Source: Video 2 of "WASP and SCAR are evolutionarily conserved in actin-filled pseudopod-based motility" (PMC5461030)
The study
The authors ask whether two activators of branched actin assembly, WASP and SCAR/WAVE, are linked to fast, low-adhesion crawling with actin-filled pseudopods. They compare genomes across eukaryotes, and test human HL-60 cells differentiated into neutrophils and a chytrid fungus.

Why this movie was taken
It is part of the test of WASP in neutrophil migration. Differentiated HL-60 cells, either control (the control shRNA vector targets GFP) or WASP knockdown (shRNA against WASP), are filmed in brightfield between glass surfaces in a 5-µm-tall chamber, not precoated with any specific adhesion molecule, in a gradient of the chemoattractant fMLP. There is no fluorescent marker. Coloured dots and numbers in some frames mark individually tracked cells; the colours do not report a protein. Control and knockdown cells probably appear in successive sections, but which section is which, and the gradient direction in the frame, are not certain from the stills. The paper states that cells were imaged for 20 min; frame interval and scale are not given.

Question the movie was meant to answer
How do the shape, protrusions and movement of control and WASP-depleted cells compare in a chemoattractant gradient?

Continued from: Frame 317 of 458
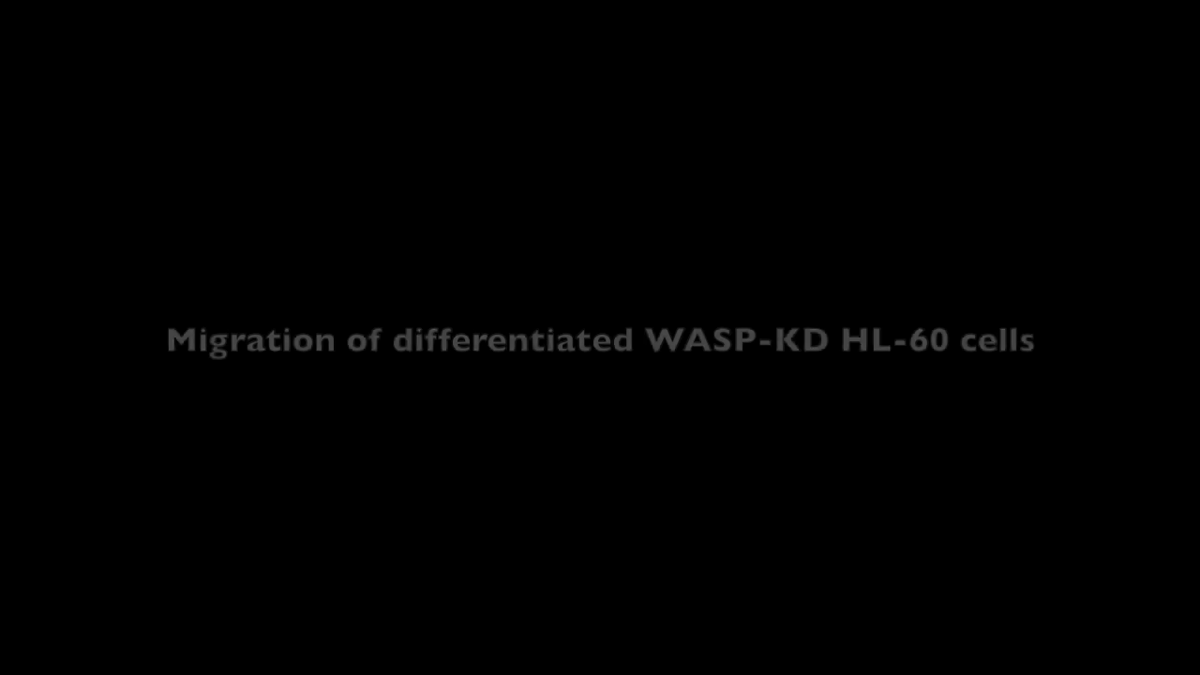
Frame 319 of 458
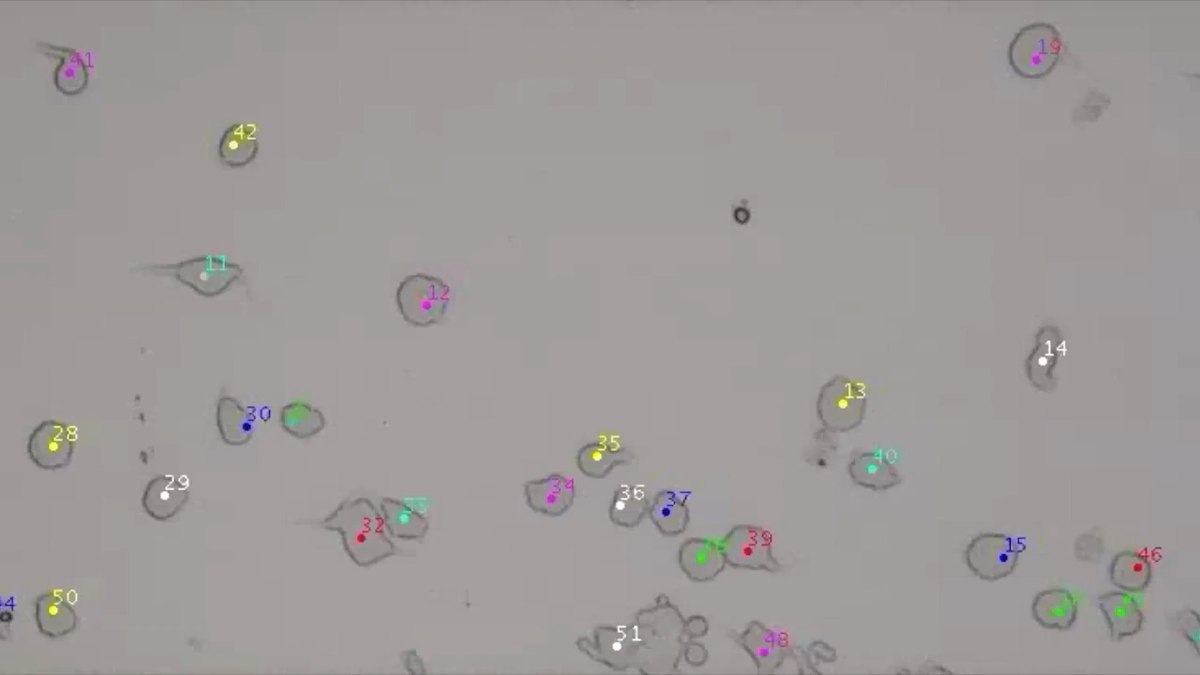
The WASP-knockdown cells now appear, and many look weakly polarised: 12, 19, 13, 28, 29 and 42 are smooth, nearly round discs with no obvious pseudopod. Cells 12, 19 and 42 have open space around them, so crowding does not explain their shape. Weak Arp2/3-driven front assembly after WASP loss could, but so could poor differentiation, a weak fMLP response or a pause, and the controls included compact cells too.

Shape asymmetry is not abolished. Cell 11 is spindle-like with a long, thin process, 41 also bears one, 32 is drawn to a point, and 14 is elongated and bent. The processes resemble the slow-releasing tails of the control cells, so these cells may have moved or stuck to the glass. Rounded bulges beside 51 could be blebs, which pressure pushes out without branched actin, or small neighbouring cells.

These are new cells despite the reused numbers, and one view cannot show speed, direction or whether the round cells will crawl.

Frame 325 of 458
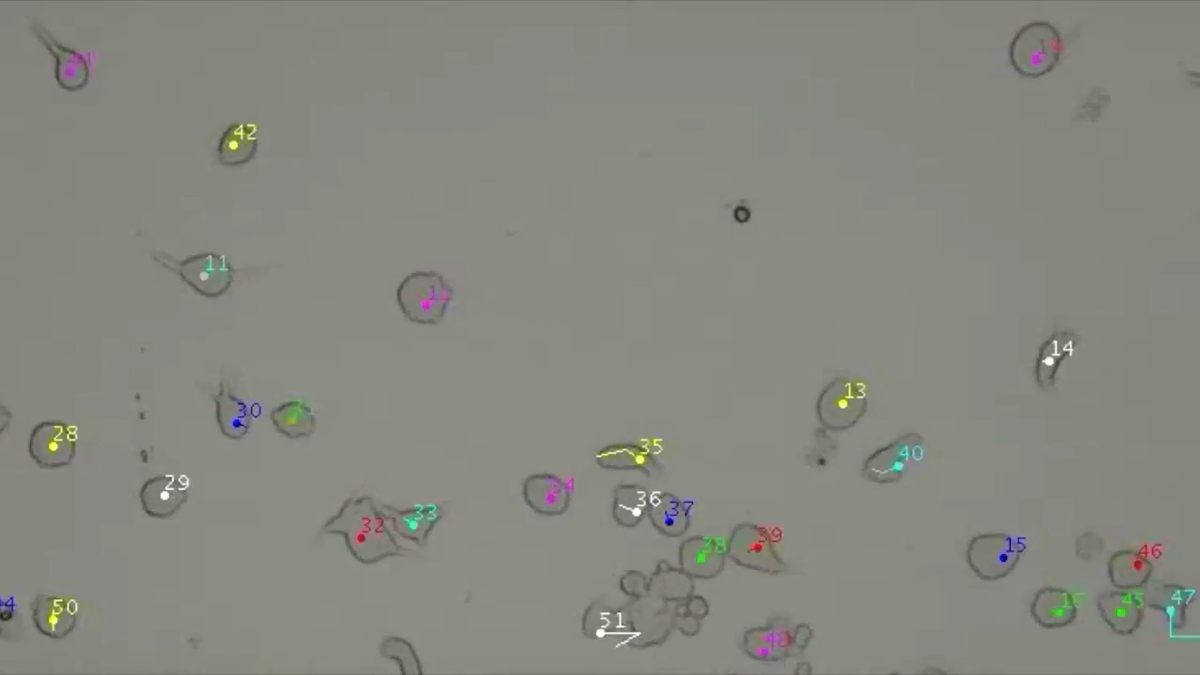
WASP-depleted cells can still break symmetry and protrude, but few convert this into travel so far. Cell 35 stretches along the narrow extension it already had, and its front and rear both advance about half a body length, so that extension was its front, and 40 elongates and begins to turn and move. SCAR/WAVE or residual WASP could drive Arp2/3 in these cells.

Elsewhere shape change and movement are uncoupled. Cell 11 shortens from a spindle to a teardrop as its process re-angles, 41's process straightens, and 30 draws out a stalk, yet their bodies hardly move. Such processes are therefore weaker evidence of recent crawling than I suggested. Poorly sustained fronts or local sticking could explain this.

Cells 12, 13, 19, 28, 29 and 42 remain compact and nearly stationary, several in open space. Beside 51, one rounded bulge enlarges and others persist, which favours blebbing, although small neighbouring cells remain possible; 51's zigzag track may partly be marker jumping. The interval is only two image steps, so pausing is not excluded.

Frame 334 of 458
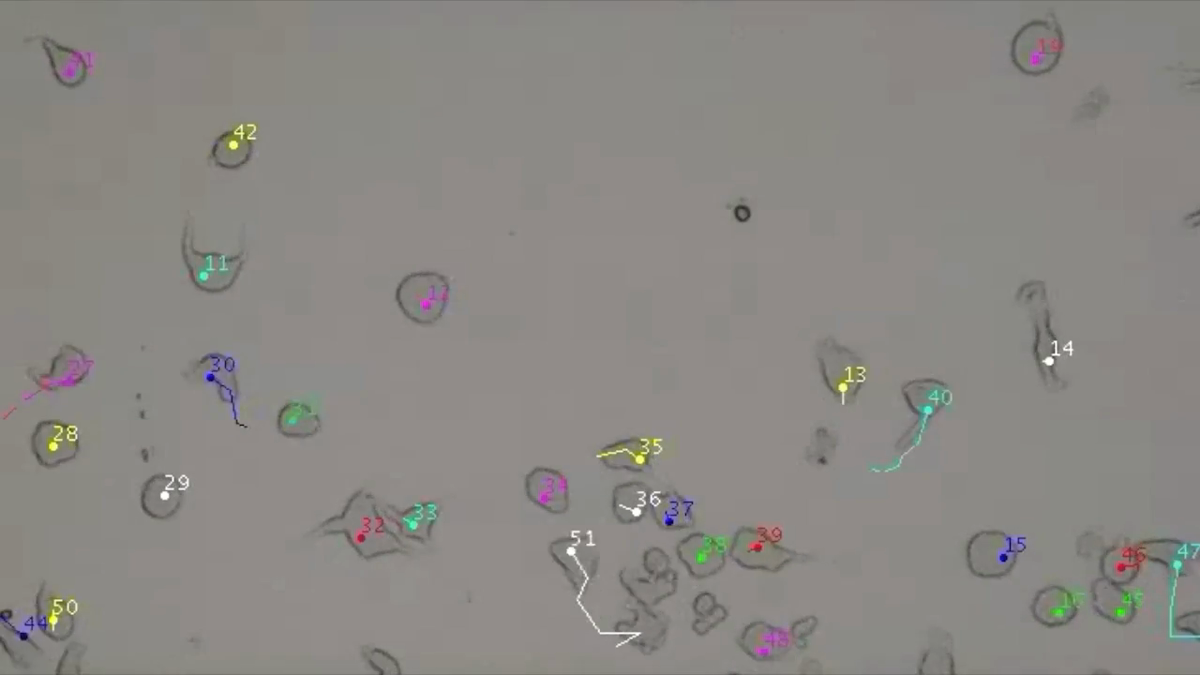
A subset of WASP-depleted cells now builds broad fronts and crawls, so knockdown has not abolished polarity. Cell 13, which I had counted among the compact discs, spreads a wide, faint lobe, narrows at the rear and starts to advance; cell 40 elongates, fans out at its leading end and turns, drawing a narrow tail behind it. SCAR/WAVE or residual WASP probably sustains Arp2/3 there. Cell 30 also advances along its stalk, so that was a developing front. These cells and 51 head toward the open area, consistent with retained fMLP sensing, though dispersal could contribute.

Cell 14 extends a long lobed protrusion, 11 raises two horn-like processes and the disc-like 19 pushes out a thin one, yet all three bodies hardly move, perhaps from poor traction or local sticking. Cells 12, 15, 28, 29 and 42 remain compact.

As 51 leaves, the bulges beside it separate into distinct rounded bodies, so my preference for blebbing was probably wrong: a cell clump fits better, although fragmentation is possible.

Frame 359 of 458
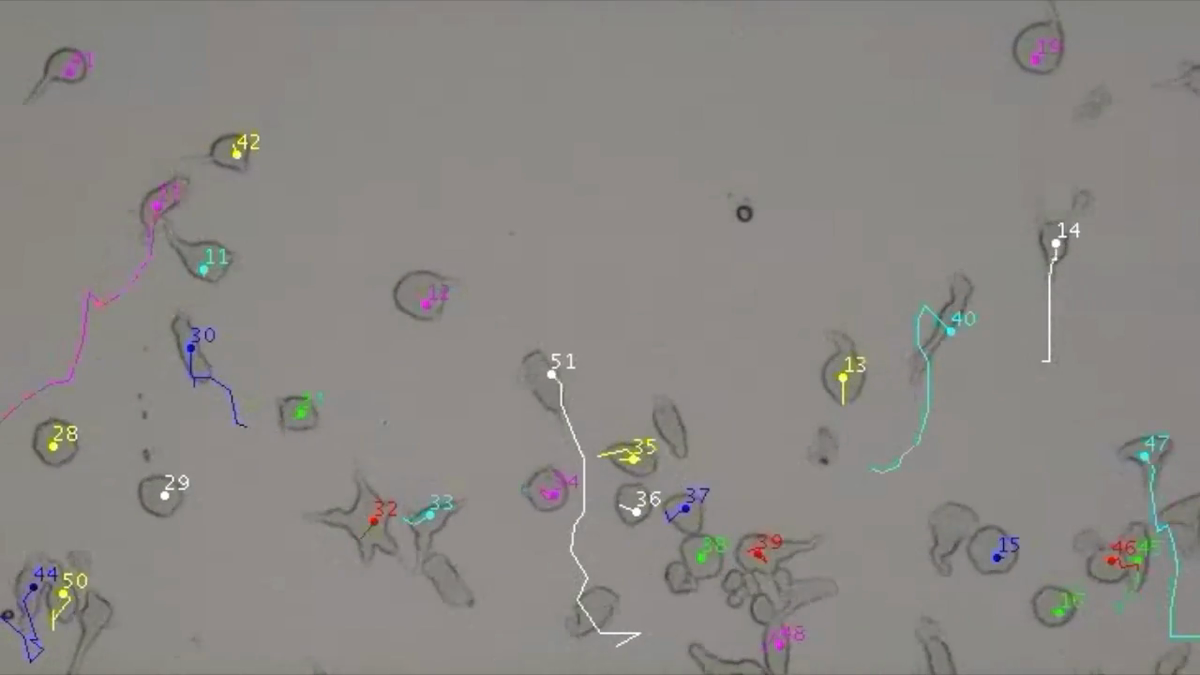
WASP-depleted cells that hold one front now travel several body lengths, so knockdown leaves a motile subset. Cells 51 and 47 crawl fairly straight into the open area; 27 pauses as it meets 11's process, then continues, and 40 advances before turning sideways. An unnumbered cell even threads past 36 and 37 out of the crowd. SCAR/WAVE or residual WASP could supply the Arp2/3 activity, and the mostly shared heading is consistent with fMLP sensing.

Other cells protrude without travelling. Cell 32 becomes star-shaped and 39 grows branching processes, as if several sites compete and none wins, or as if local sticking pins them. Round cells join in: 19 keeps a thin process that swings to new angles, 41 does the same, and 42 and 12 sprout small spikes, all on bodies that stay put. Cell 13's broad lobe narrows to a thin, curved process while its body stays in place, so the advance I reported was not sustained. Cell 14, however, which I called stationary, moves its body up along its extended lobe, so traction there was delayed rather than absent.

Cells 15, 28, 29 and 36 stay compact, making prolonged inactivity likelier than brief pauses.

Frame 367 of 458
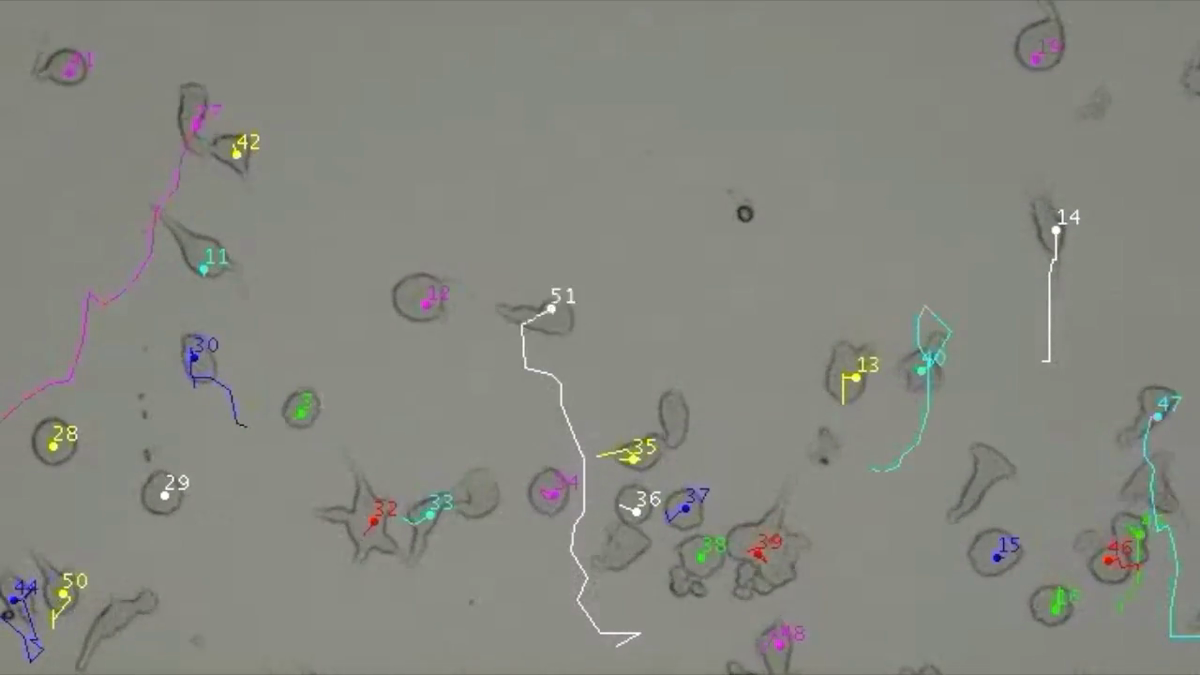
The motile WASP-depleted cells can still build fronts, but several now re-aim or lose them. Cell 51 advances, bends, then turns sharply sideways with a broad lobe leading and a narrow tail behind, so actin assembly has probably shifted to a new side of its cortex. Cell 27 frees itself from 11, whose process is left longer, perhaps drawn out by that contact, and squeezes past 42. A broad cell that had lain against 48 crawls up onto 39 and overlaps it.

Cell 40 retracts its far end and compacts back over its own track, so the turn I described has ended in retreat; 30 also shortens. Loss of front signalling with continued myosin contraction would explain both. The cell that threaded out of the crowd has stalled near 35, while an unnumbered crawler rounds up on reaching 33.

Cell 47 and a fan-fronted neighbour of 15 still progress. Cell 32 stays pinned and star-shaped, 19 and 42 keep processes on stationary bodies, and 15, 28 and 29 remain compact. Controls also turned and stalled, so these episodes alone do not show a WASP defect.

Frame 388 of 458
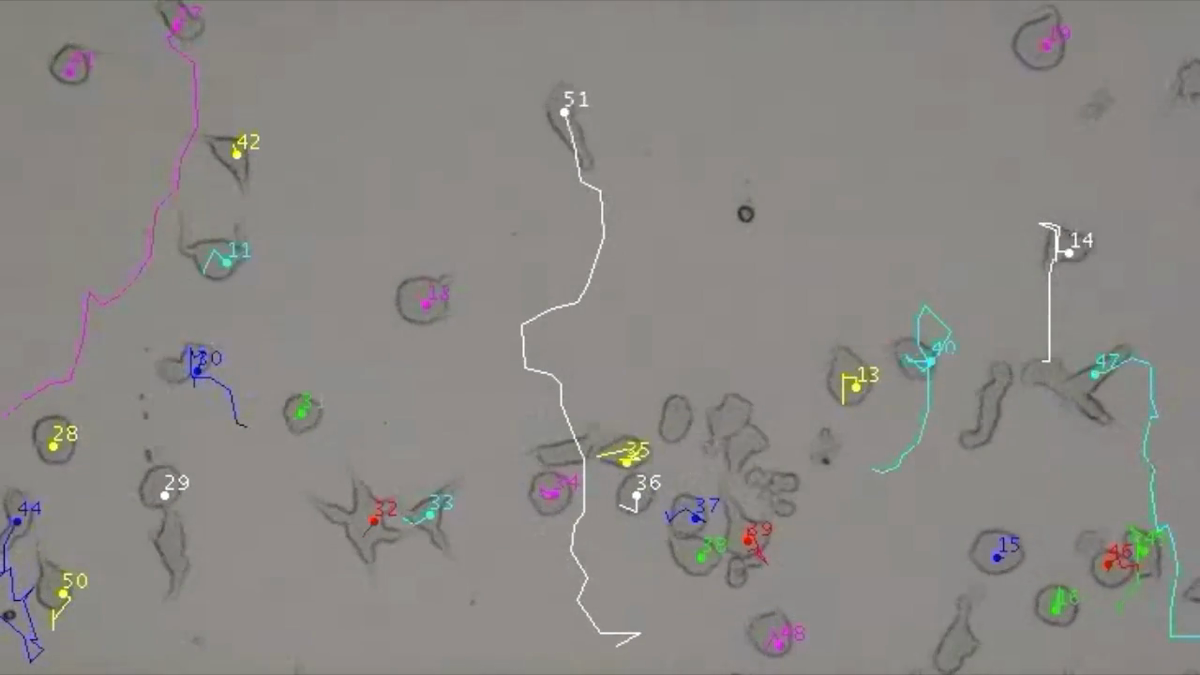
WASP-depleted cells can rebuild and re-aim a front after losing it, so restarting is not abolished. Cell 51 swings its broad lobe back toward the open area and crawls several body lengths, making its sideways turn a detour. The cell that rounded up beside 33 elongates again and travels until it reaches 35, so that rounding was a pause. Another squeezes between 36 and 37 and emerges with a broad, lobed front. Cell 47 bends its front round and heads sideways, its tail following, until it runs into a neighbour and their outlines merge. SCAR/WAVE or residual WASP probably supplies the Arp2/3 activity, aimed by fMLP signalling.

The broad cell that overlapped 39 pulls away together with a chain of rounded bodies; whether these beads are cells, blebs or fragments is unclear.

Fronts still fail elsewhere: 14 shortens and stalls, 48 rounds up, and 11 re-forms two horns without travelling. Cell 19's process keeps swinging and 42 stretches into a spindle, both without travel. Cells 15, 28 and 29 remain compact, and 32 stays star-shaped, so a large non-travelling fraction persists.

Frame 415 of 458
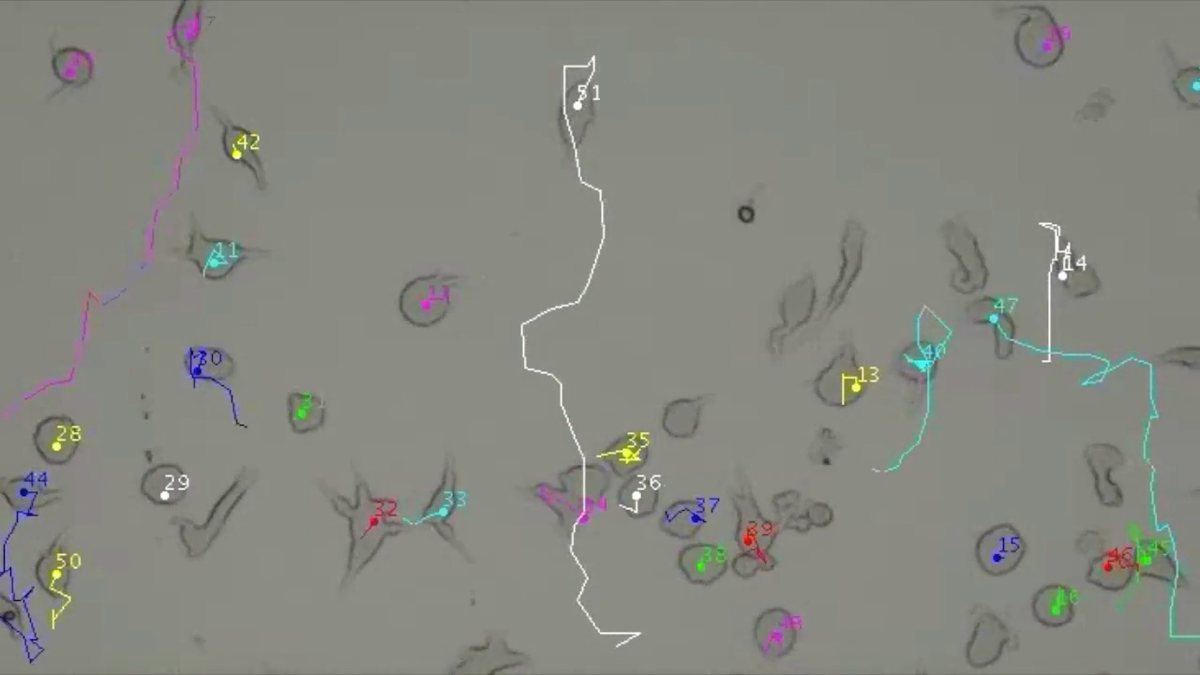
The motile WASP-depleted cells still build strong fronts and steer, while most others stay put. Two unnumbered crawlers leave the crowd by 39 and travel several body lengths past 13, one with a fan-like front and narrow tail; they touch briefly, then separate. Cell 47 disengages from its neighbour and crawls on sideways across 14's path, so its new heading is sustained. Another curls almost into a C beside 40, then straightens and moves on, as if its front swung around before settling. SCAR/WAVE or residual WASP probably supplies the Arp2/3 activity. The beads I described as pulling away from 39 with the lobed cell remain behind, so they were not part of that crawler.

Persistence can fail: 51 advances, veers sideways, then backs down its track, and 14 ends rounded, its marker drawn back. The cell below 29 bends and stretches repeatedly with little net travel.

The crawler that had reached 35 folds against 34 and wedges under it, so the angular outline there is two overlapping cells. Cells 32, 33 and 42 keep spiky processes without travelling, and 19 and 12 bear thin ones, consistent with competing protrusions or local sticking. Cells 15, 28 and 29 remain compact.

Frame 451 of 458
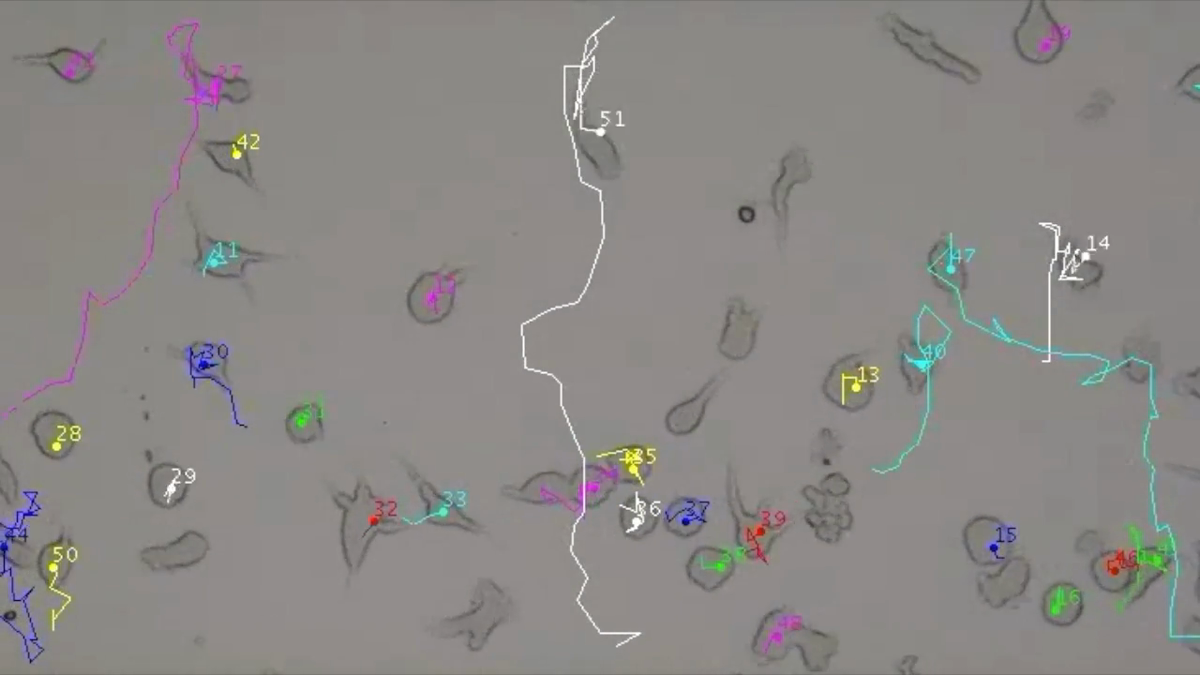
WASP-depleted cells remain split between a motile minority, whose persistence varies, and a large fraction that hardly travels. The C-shaped cell that straightened beside 40 now crawls on through the open area as a long, narrow cell. The pair past 13 presses together again into a broad, ragged mass and loses ground before parting; one then resumes its advance while the other lags. Residual WASP or SCAR/WAVE probably supports these fronts, but contact can interrupt them.

Cell 51 advances again, then returns down its track; 27 retreats too, while 47 turns toward the open area, then compacts. Another crawler stalls against 15, whose outline it indents. Cell 40 extends and withdraws a process without travelling, and the cell stalled since it threaded past 36 draws out a long one while staying in place, so protrusion there is still uncoupled from movement.

The beads beside 39 gather into a detached, grape-like cluster, making a blebbing, perhaps dying, cell more plausible, though a clump remains possible. Cells 28 and 29 stay compact and 32 stays spiky. Fewer sustained crawlers than in the controls would suit a WASP requirement.

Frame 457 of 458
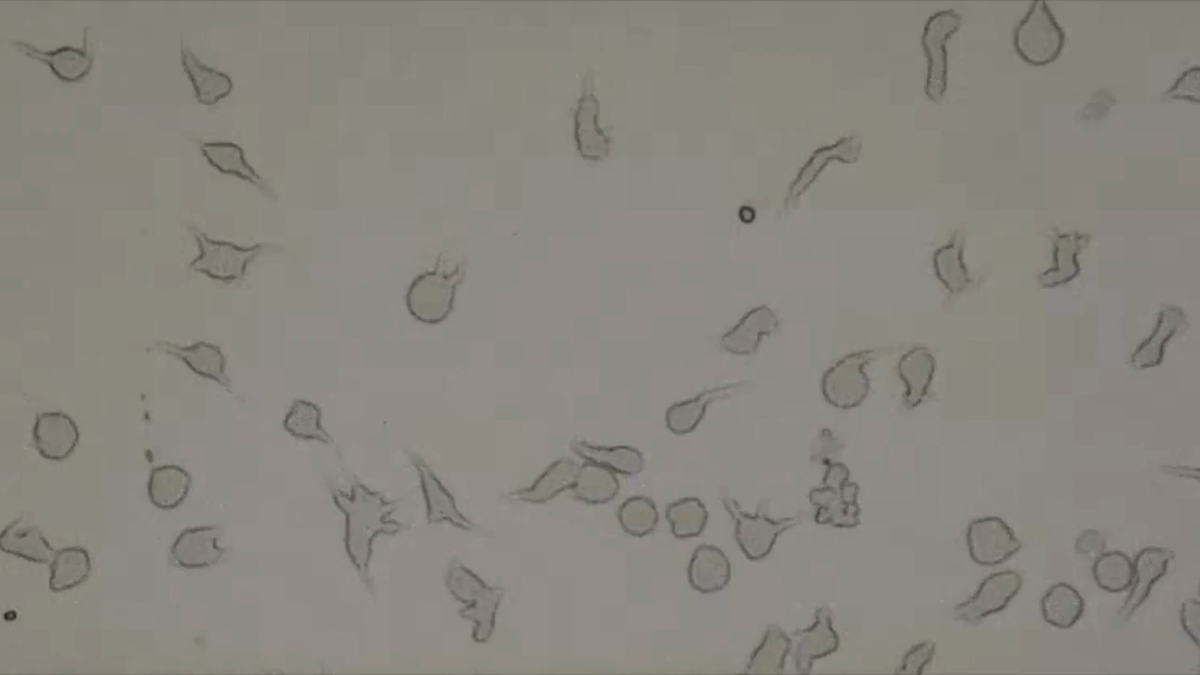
The WASP-depleted cells end the movie as they have been throughout: many change shape, but few travel. The crawler that had stalled against 15 lengthens and pulls clear, and 15's dented outline rounds out again, so contact had deformed both cells only temporarily. Cell 14 turns from a rounded cell into an angular, elongated one, and a cell to the right of 40 stretches into a dumbbell, so front assembly can still restart, probably through SCAR/WAVE or residual WASP acting on Arp2/3. The cell stalled near 35 lengthens its thin process further while its body stays in place, again showing extension uncoupled from travel. With the tracks gone, 12 and 13 plainly bear slender processes on otherwise round bodies. Cells 28, 29, 36 and 37 remain smooth discs.

Knockdown therefore spares some pseudopods and crawling. Among separable cells, only about 12% of ten-step stretches covered more than one body length, against about 44% in the controls, which suggests WASP supports effective pseudopods. Only 23 and 15 cells could be followed, one field each, so partial knockdown and differentiation differences still limit the conclusion.

